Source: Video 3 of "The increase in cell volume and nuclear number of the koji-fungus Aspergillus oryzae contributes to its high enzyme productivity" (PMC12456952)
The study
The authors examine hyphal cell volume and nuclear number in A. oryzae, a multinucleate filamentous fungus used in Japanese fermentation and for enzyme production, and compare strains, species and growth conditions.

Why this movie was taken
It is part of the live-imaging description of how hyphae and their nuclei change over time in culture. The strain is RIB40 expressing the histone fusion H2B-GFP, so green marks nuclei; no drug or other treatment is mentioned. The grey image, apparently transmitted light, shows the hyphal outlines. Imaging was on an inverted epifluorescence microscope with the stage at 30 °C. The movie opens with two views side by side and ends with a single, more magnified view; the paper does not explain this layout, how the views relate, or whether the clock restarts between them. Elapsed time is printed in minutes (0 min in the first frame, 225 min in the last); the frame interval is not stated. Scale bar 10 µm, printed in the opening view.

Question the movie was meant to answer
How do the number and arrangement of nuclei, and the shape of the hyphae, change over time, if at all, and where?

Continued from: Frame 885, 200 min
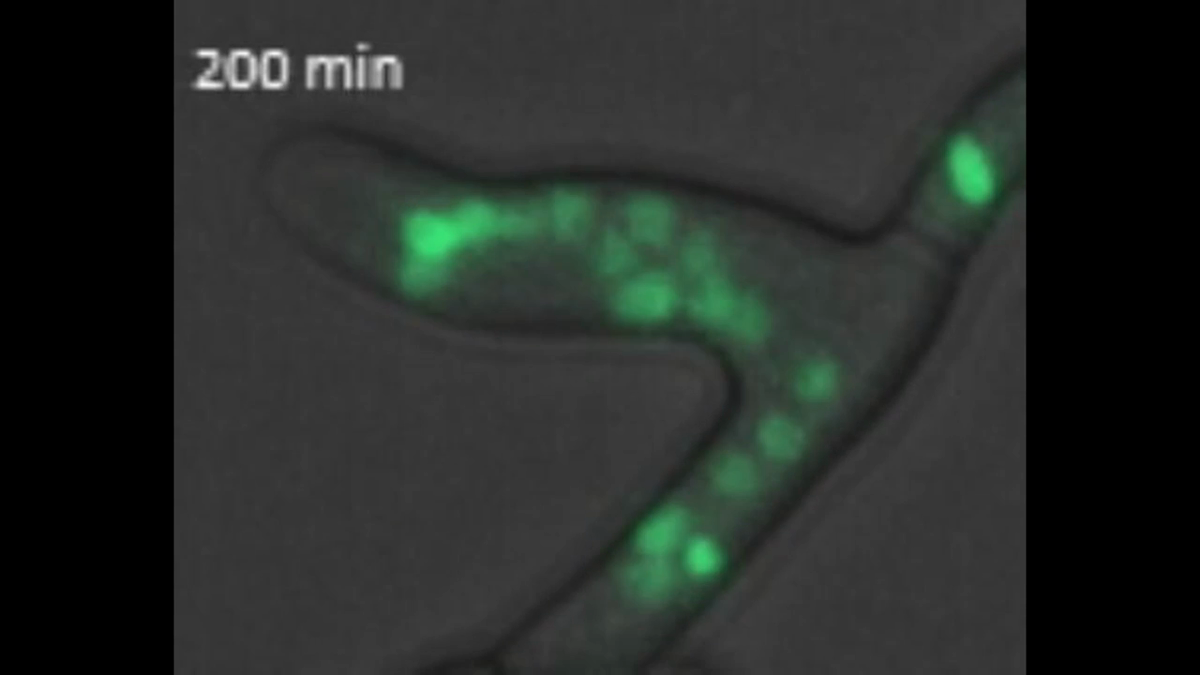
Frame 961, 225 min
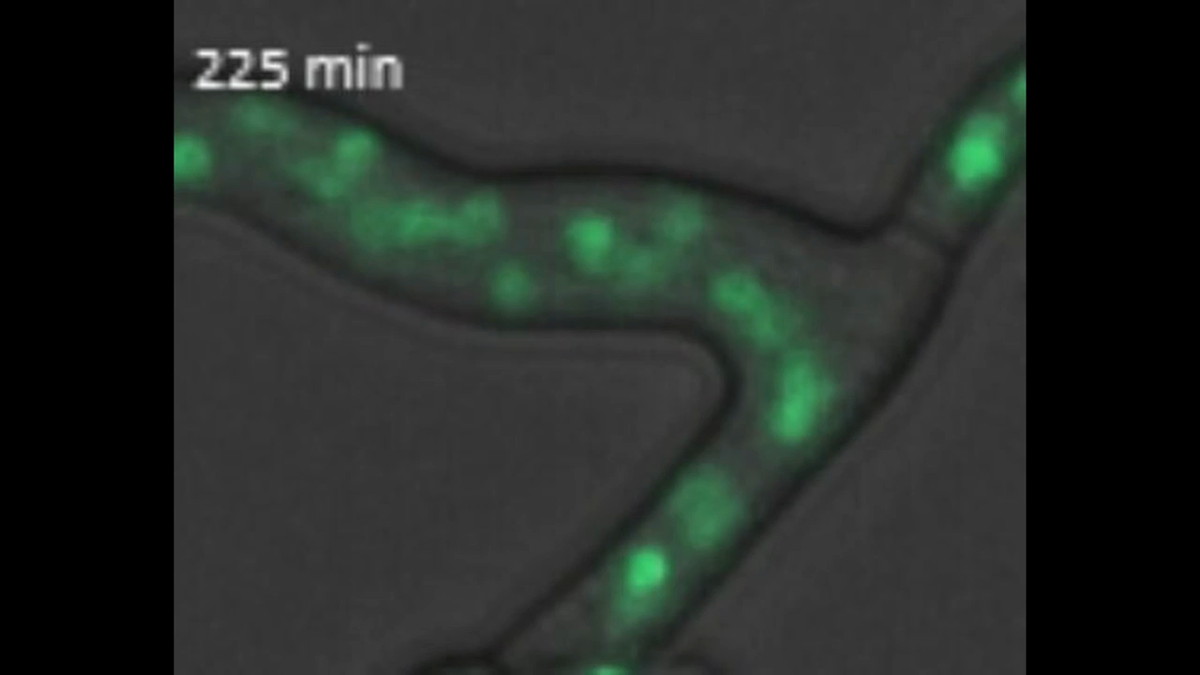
The branch has become a long multinucleate hypha, and its nuclei now spread along it in interphase. The tip keeps advancing, at least as fast as before, and leaves the view by about 215–220 min. The nuclei follow unevenly: the stretched chain breaks up by 205 min, and the leaders reach the edge of view by 225 min, suggesting intermittent motor pulling or flow. About 16–18 nuclei fit at 220 min, so the post-mitotic gain persists. A bright, compact nucleus lingers in the parent through most of the interval, too long for delayed mitosis to be the likely explanation, which weakens my reading of imperfect synchrony.

Across the septum, the compact oval gives way to two small, bright nuclei by 205 min, and about three are visible by 220 min. The wider opening view of the same moments, 140–145 min on its clock, shows other nuclei of this row already as compact dots, so the neighbour most likely divided 15–20 min after the branch rather than merely receiving nuclei. None is seen crossing the septum, which fits separate cell-cycle timing in each compartment.

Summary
*A. oryzae* hyphae grow as shared-cytoplasm tubes. Tips extend the wall, septa set compartments, mitosis adds nuclei, and motors or flow probably distribute them. In the first opening hypha, septa appear at 35–50 min and slender branches emerge between 0 and about 130 min. The thin branch's compartment doubles from five to ten nuclei at 110–115 min, the oldest branch's compartment divides at 150 min, and the one between them at 210 min. In the second, a dome beside the septum becomes a broad branch whose crowded nuclei divide at 125 min.

The magnified hypha is this second one: from its 60 min onward it matches the opening view frame by frame. Its clock starts 60 min earlier, making the clips overlapping records, not replicates. There, a septum appears by 20 min and a dome by 50–80 min. Nuclei enter by 100–120 min, before any clear mitosis, and the branch polarizes by 160 min. The burst at 180–190 min is the opening view's 125 min burst, and nuclei then spread along the branch.

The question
The movie answers partly. Nuclear number rises, mainly by local bursts of mitosis: from five to ten in the thin branch's compartment, and from about eight to 16–18 in view in the magnified one (40 versus 220 min). Overlap and limited fields prevent exact counts elsewhere. Arrangement depends on the tube: single file in the 2–3 µm branch, several abreast in the roughly 6 µm branch. Shape changes mainly by branching behind the tip and beside septa, while parent walls elsewhere largely keep their form. Broad branches arise from a 4–5 µm parent. Another movie of this study also shows a thin, single-file hypha producing a broad, crowded branch, and in other work nuclear number and width rise together over days of culture (PMC7275602), but this does not show whether nuclei drive width.

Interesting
1. Mitosis is nearly synchronous within a compartment, yet neighbours divide 15–100 min apart. One nucleus beyond a septum divided with the thin branch's compartment, so septa do not always separate timing. Closed or plugged pores may confine a cell-cycle signal; in *A. nidulans* pores close at mitosis (PMC8999480). I am fairly sure of the timing, less of the cause. Test with a tubulin or mitotic marker, tagged septal-plug proteins and plugging mutants.

2. Both the broad and the thin branch begin, and take in nuclei, before their compartments' visible bursts. Branch initiation may therefore need existing nuclei or only wall delivery, with mitosis following volume growth. I am fairly sure of the order in these two branches. Test by measuring volume and nuclei in three dimensions across many branches, and by blocking mitosis before branching.

3. One parent makes a branch wider than itself, whereas the other hypha makes narrower ones. Width may be set by the size of the tip's secretory zone, with crowded nuclei a cause or a consequence. The difference is clear, the mechanism a guess. Test by imaging tagged vesicles and polarity proteins, and by altering nuclear number.

